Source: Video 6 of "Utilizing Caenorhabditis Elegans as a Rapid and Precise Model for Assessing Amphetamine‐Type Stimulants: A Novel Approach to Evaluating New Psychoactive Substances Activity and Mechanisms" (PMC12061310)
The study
The authors expose the nematode C. elegans to amphetamine-type stimulants, including amphetamine (AMPH), methamphetamine (METH), MDA, MDMA and related compounds, in liquid or on agar, and record how the animals move. They also compare wild type with neurotransmitter-pathway mutants.

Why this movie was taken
It belongs to the crawling assay on drug-containing agar, the counterpart of the swimming assay in liquid. By its legend, day-1 adult worms were moved to an NGM plate containing 10 mM MDA and recorded continuously for 10 min, shown at 30x speed. The drug is unsure: the main text numbers the crawling videos differently, which would make this METH or MDMA. The strain is not stated, probably wild-type N2. Single view, no fluorescent marker; the colours have no stated meaning. No printed clock, label or scale bar; the frame interval is not given. Some frames are duplicates.

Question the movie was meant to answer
Do adult worms on agar containing the drug change how they crawl or hold their bodies over the recording, and if so, how and when?

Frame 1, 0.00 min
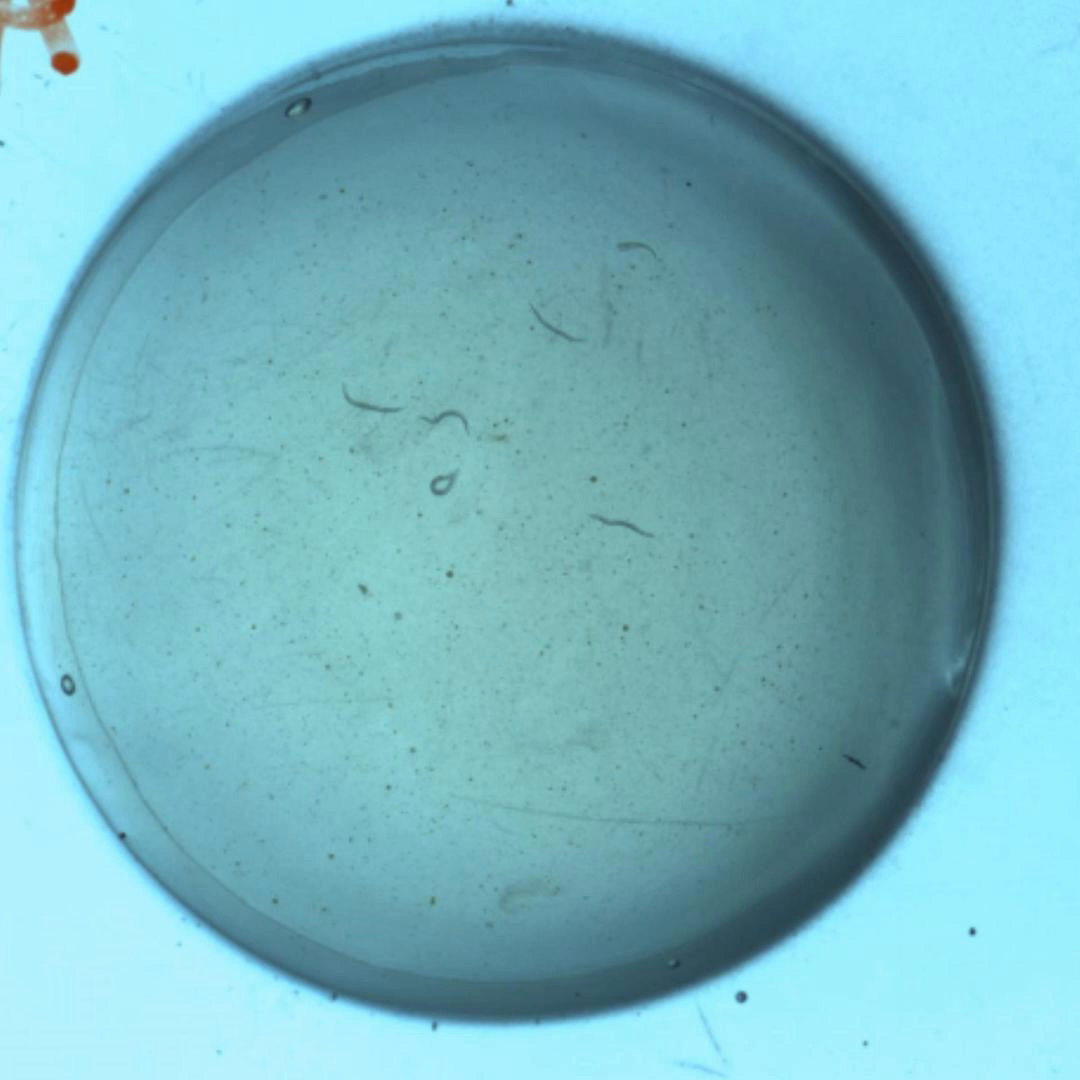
Half a dozen or so adult C. elegans lie on the drug-containing agar, and most still hold the open, shallow bends of crawling worms. One in the central group is more sharply arched, and a small closed ring with a short tail beside it is probably a worm coiled on itself, as in a deep omega turn. A single frame cannot show who is moving, or how long the worms have been in contact with the drug.

A worm crawls on its side by passing dorsoventral bends along its body. Cholinergic motor neurons contract muscle on one side while GABAergic neurons relax the opposite side, and the worm pushes against the surface film that holds it to the agar. Monoamines tune this circuit: in other work, dopamine and serotonin slow locomotion, while tyramine shapes reversals and turns.

Amphetamine-type drugs disturb monoamine transport and release, and may also act directly on amine receptors or amine-gated channels. The experiment asks whether the drug, here MDA by the legend though possibly METH or MDMA, upsets crawling or posture. It must first enter through the mouth or cuticle, so any effect should probably build over minutes. These postures are therefore not a drug-free baseline, and their place in the exposure has to be settled from what follows.

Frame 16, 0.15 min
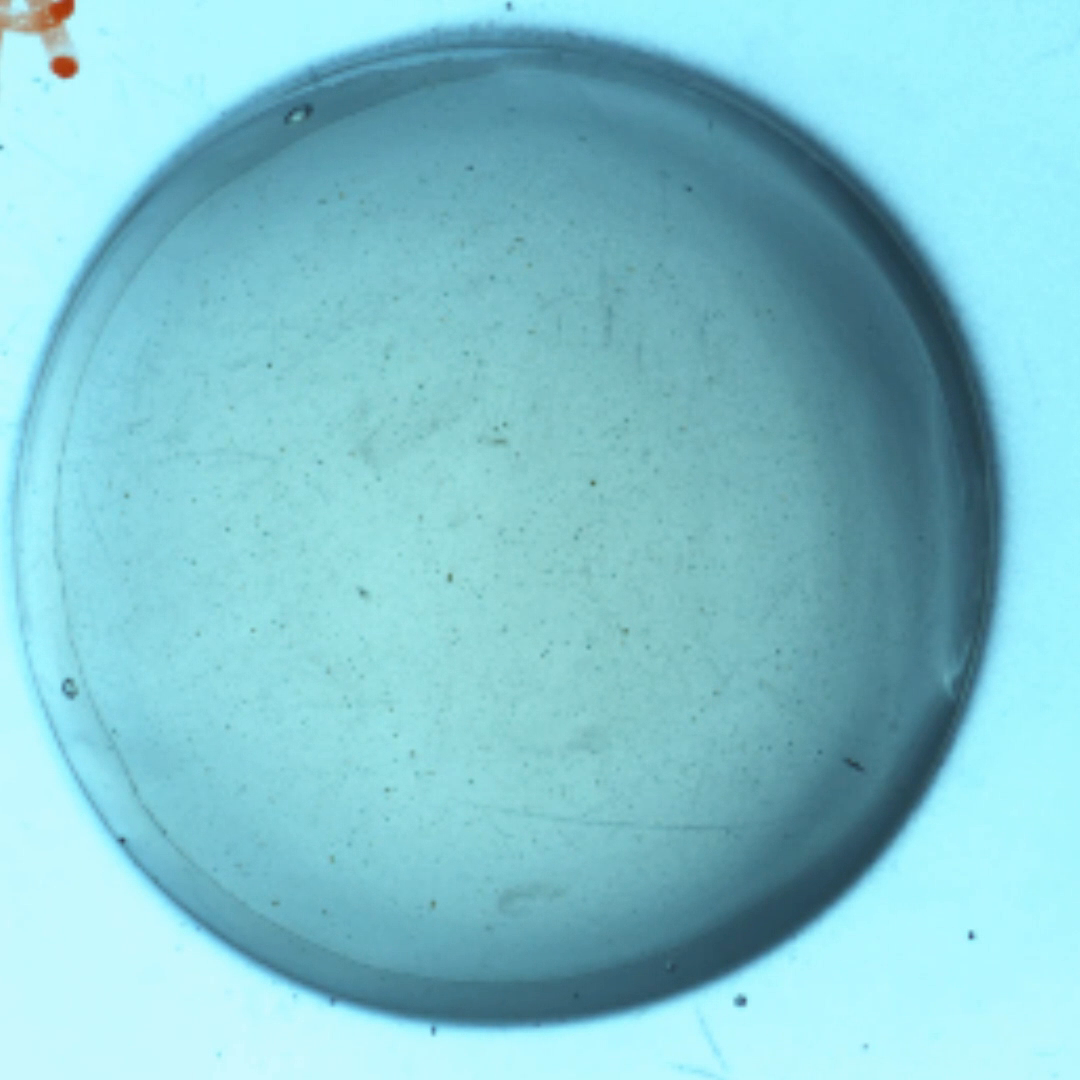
No worm is on the agar now, so drug exposure has probably not begun. All the adults, including the coiled one, vanish together between two consecutive frames within the first few seconds, while the agar marks stay and the plate's framing and lighting shift slightly. Worms could not do this: in other work an adult crawls roughly a body length in several seconds, and they would leave at different times. The movie most likely opens with a still from another point in the recording, then cuts to the bare plate before transfer.

The opening postures therefore cannot be read as an early reference: they may come from well into exposure, so the deep coil could be a drug effect or an ordinary turn.

The short dark streak near the agar edge stays fixed throughout, so it is probably not a worm. The useful start of exposure will be when worms first reappear.

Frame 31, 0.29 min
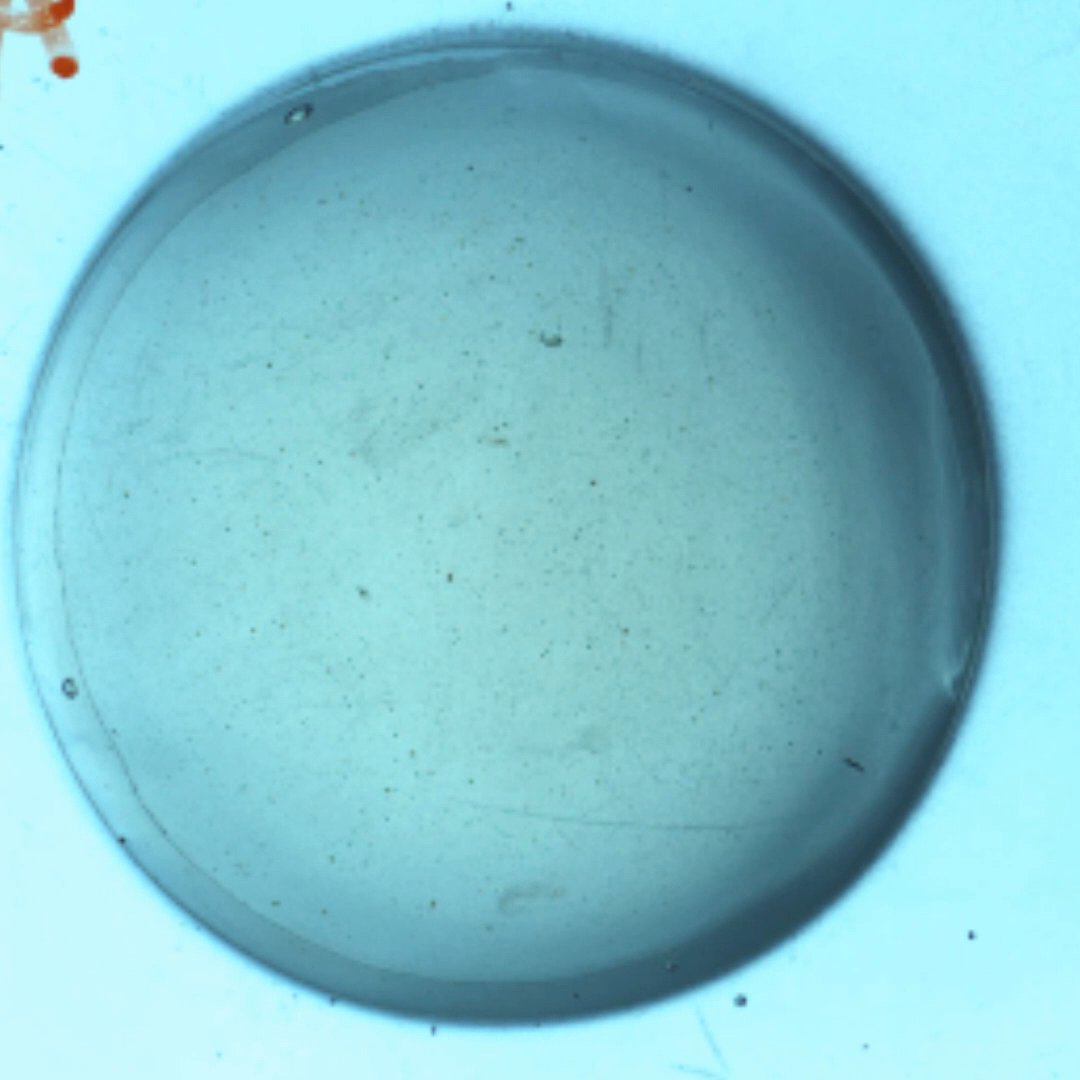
The first animal or animals have probably just reached the drug agar, so exposure likely starts around 0.27 min. A worm pick comes over the plate at 0.19 min with small branched bits on its tip that could be worms, leaves without an obvious deposit, and returns at 0.25 min. Right after this second visit, by 0.27 min, a small dark body lies on previously bare agar. It goes from a slanting streak to a compact hook by 0.29 min while the agar marks stay still, which fits a living adult bending, or a few worms in a clump of carried-over bacteria. A residue of bacteria or a dent left by the pick remains possible.

This supports the view that the opening still came from later in the recording. A hooked posture so soon after contact is more likely a reaction to handling than to the drug: in other work, touch triggers reversals and deep turns through mechanosensory neurons within seconds, whereas drug uptake should probably take longer.

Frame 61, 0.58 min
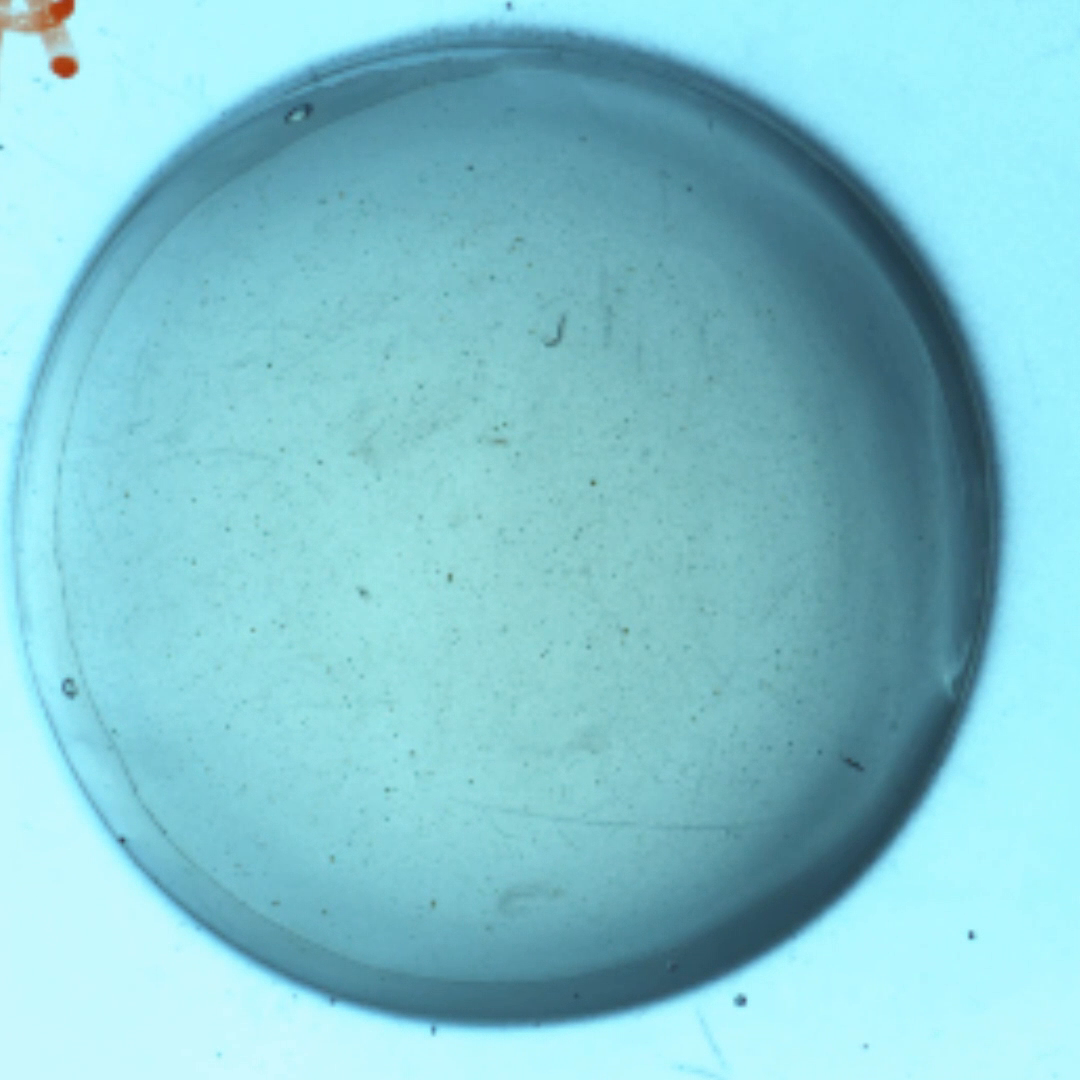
The newly placed body is almost certainly a single living adult, and it is uncurling on the drug agar. Between about 0.34 and 0.44 min its compact hook opens as one end extends away from the bend, and from 0.49 to 0.58 min it holds a J shape with one end still curled. The agar marks around it stay fixed. This argues against a pick dent or a bacterial residue, and against the clump of worms I considered earlier.

Opening the bend means that body-wall muscle on its inner side relaxes while the opposite side probably shortens, so neuromuscular control still works. Yet the animal barely leaves its landing spot. In other work an undisturbed adult would crawl one or more body lengths in this time. Recovery from handling, or bacteria carried over on the pick, probably explains the delay better than such brief drug exposure, though a fast drug effect cannot be excluded. No other worm has clearly arrived.

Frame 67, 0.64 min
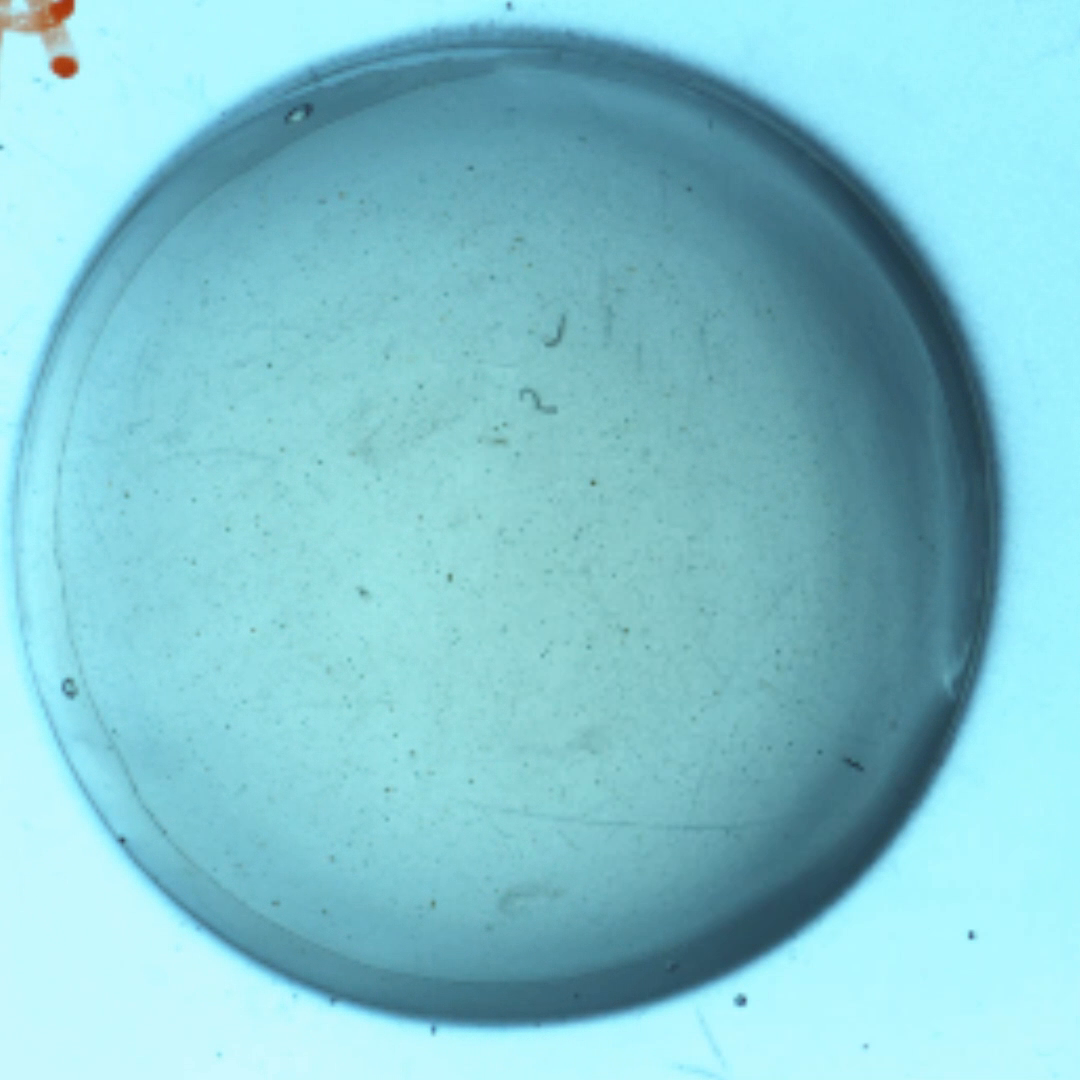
A second adult has joined the first on the drug agar, and it flexes almost at once. The pick is over the plate at 0.61 min, when a new body already lies just beside the first worm, so transfer happened after 0.60 min. That body shows mainly one open bend, then by 0.64 min carries two opposing bends. Such an S-like shape needs opposite sides of the body wall to contract at different points along its length, as in a crawling wave, so its motor circuit probably works normally on arrival. Two frames cannot show whether the wave travels, and handling could also have provoked the flexing.

The first worm keeps its J shape, perhaps slightly more open, and stays near its landing spot about 20 s after arrival. The newcomer has flexed sooner after landing, which suggests that individual recovery from handling differs. Since the worms arrive one by one, each has its own exposure clock, and any drug effect should be timed from its own landing.

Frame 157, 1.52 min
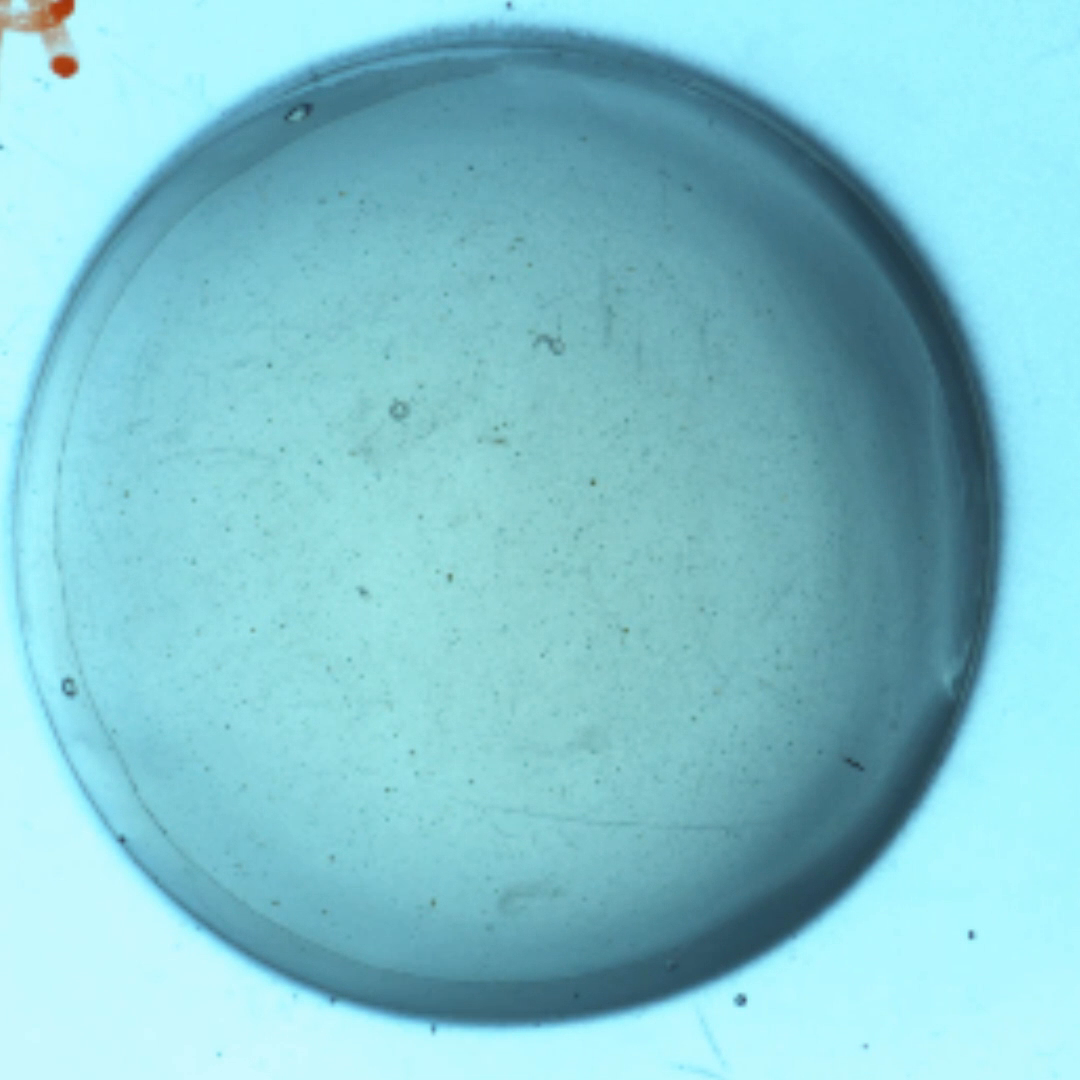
The second worm crawls vigorously, reverses, then curls its former leading end into a coil that does not reopen. From 0.79 to 0.97 min it covers over two body lengths with several shallow bends, at about a quarter of a body length per second. It then turns and crawls nearly two more by 1.11 min, so its motor circuit propagated waves well for the first half minute. After a pause it backs up about one body length along its track, and between 1.29 and 1.37 min the end that had led curls inward until the body closes into a ring. It is still a ring in the same place at 1.52 min, about 55 s after landing.

Reversal followed by a deep bend is the usual escape sequence. In other work tyramine inhibits GABA release onto ventral muscle through SER-2, which tightens the omega turn after long reversals (PMC3614513), but that turn reopens as the worm crawls on. Here one side stays shortened for about ten seconds, so the turn has probably stalled. Drug-disturbed monoamine signalling could prolong this bias, but handling remains possible without a control.

The first worm keeps its J shape until 1.23 min, then bends more deeply and loops one end without leaving its spot. Similar deepening in both worms hints at a drug effect, sooner than the minutes I expected.

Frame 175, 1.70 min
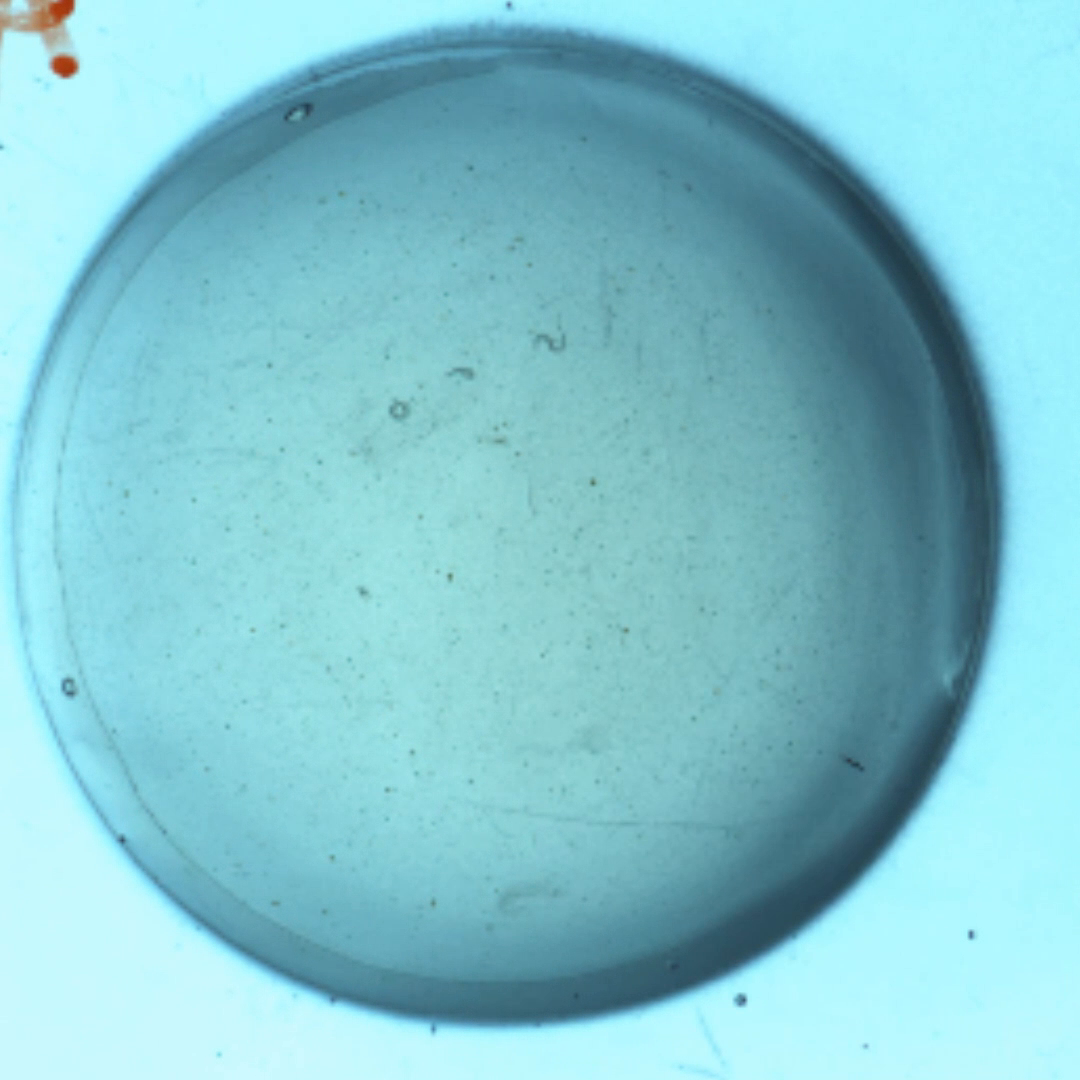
A third adult has landed on the drug agar between the first two, and it gives an early-exposure comparison. The pick carries a small dark body at its tip, and by 1.67 min an open arch lies on the agar as the pick withdraws. The newcomer holds this shallow bend to 1.70 min, so only one side of its body wall is mildly shortened. So brief a view cannot tell whether it is crawling.

The second worm stays a closed ring on the same spot about 65 s after landing. Every view since 1.37 min in which it can be seen shows that ring, about 20 s in all, so an ordinary omega turn becomes less likely. Its muscle is probably held contracted along one side, or failing to relax there. The first worm opens its looped end slightly into a hook but does not advance, so it can still adjust its bends, though not into forward waves. The drug probably contributes to both; nearby handling may too.

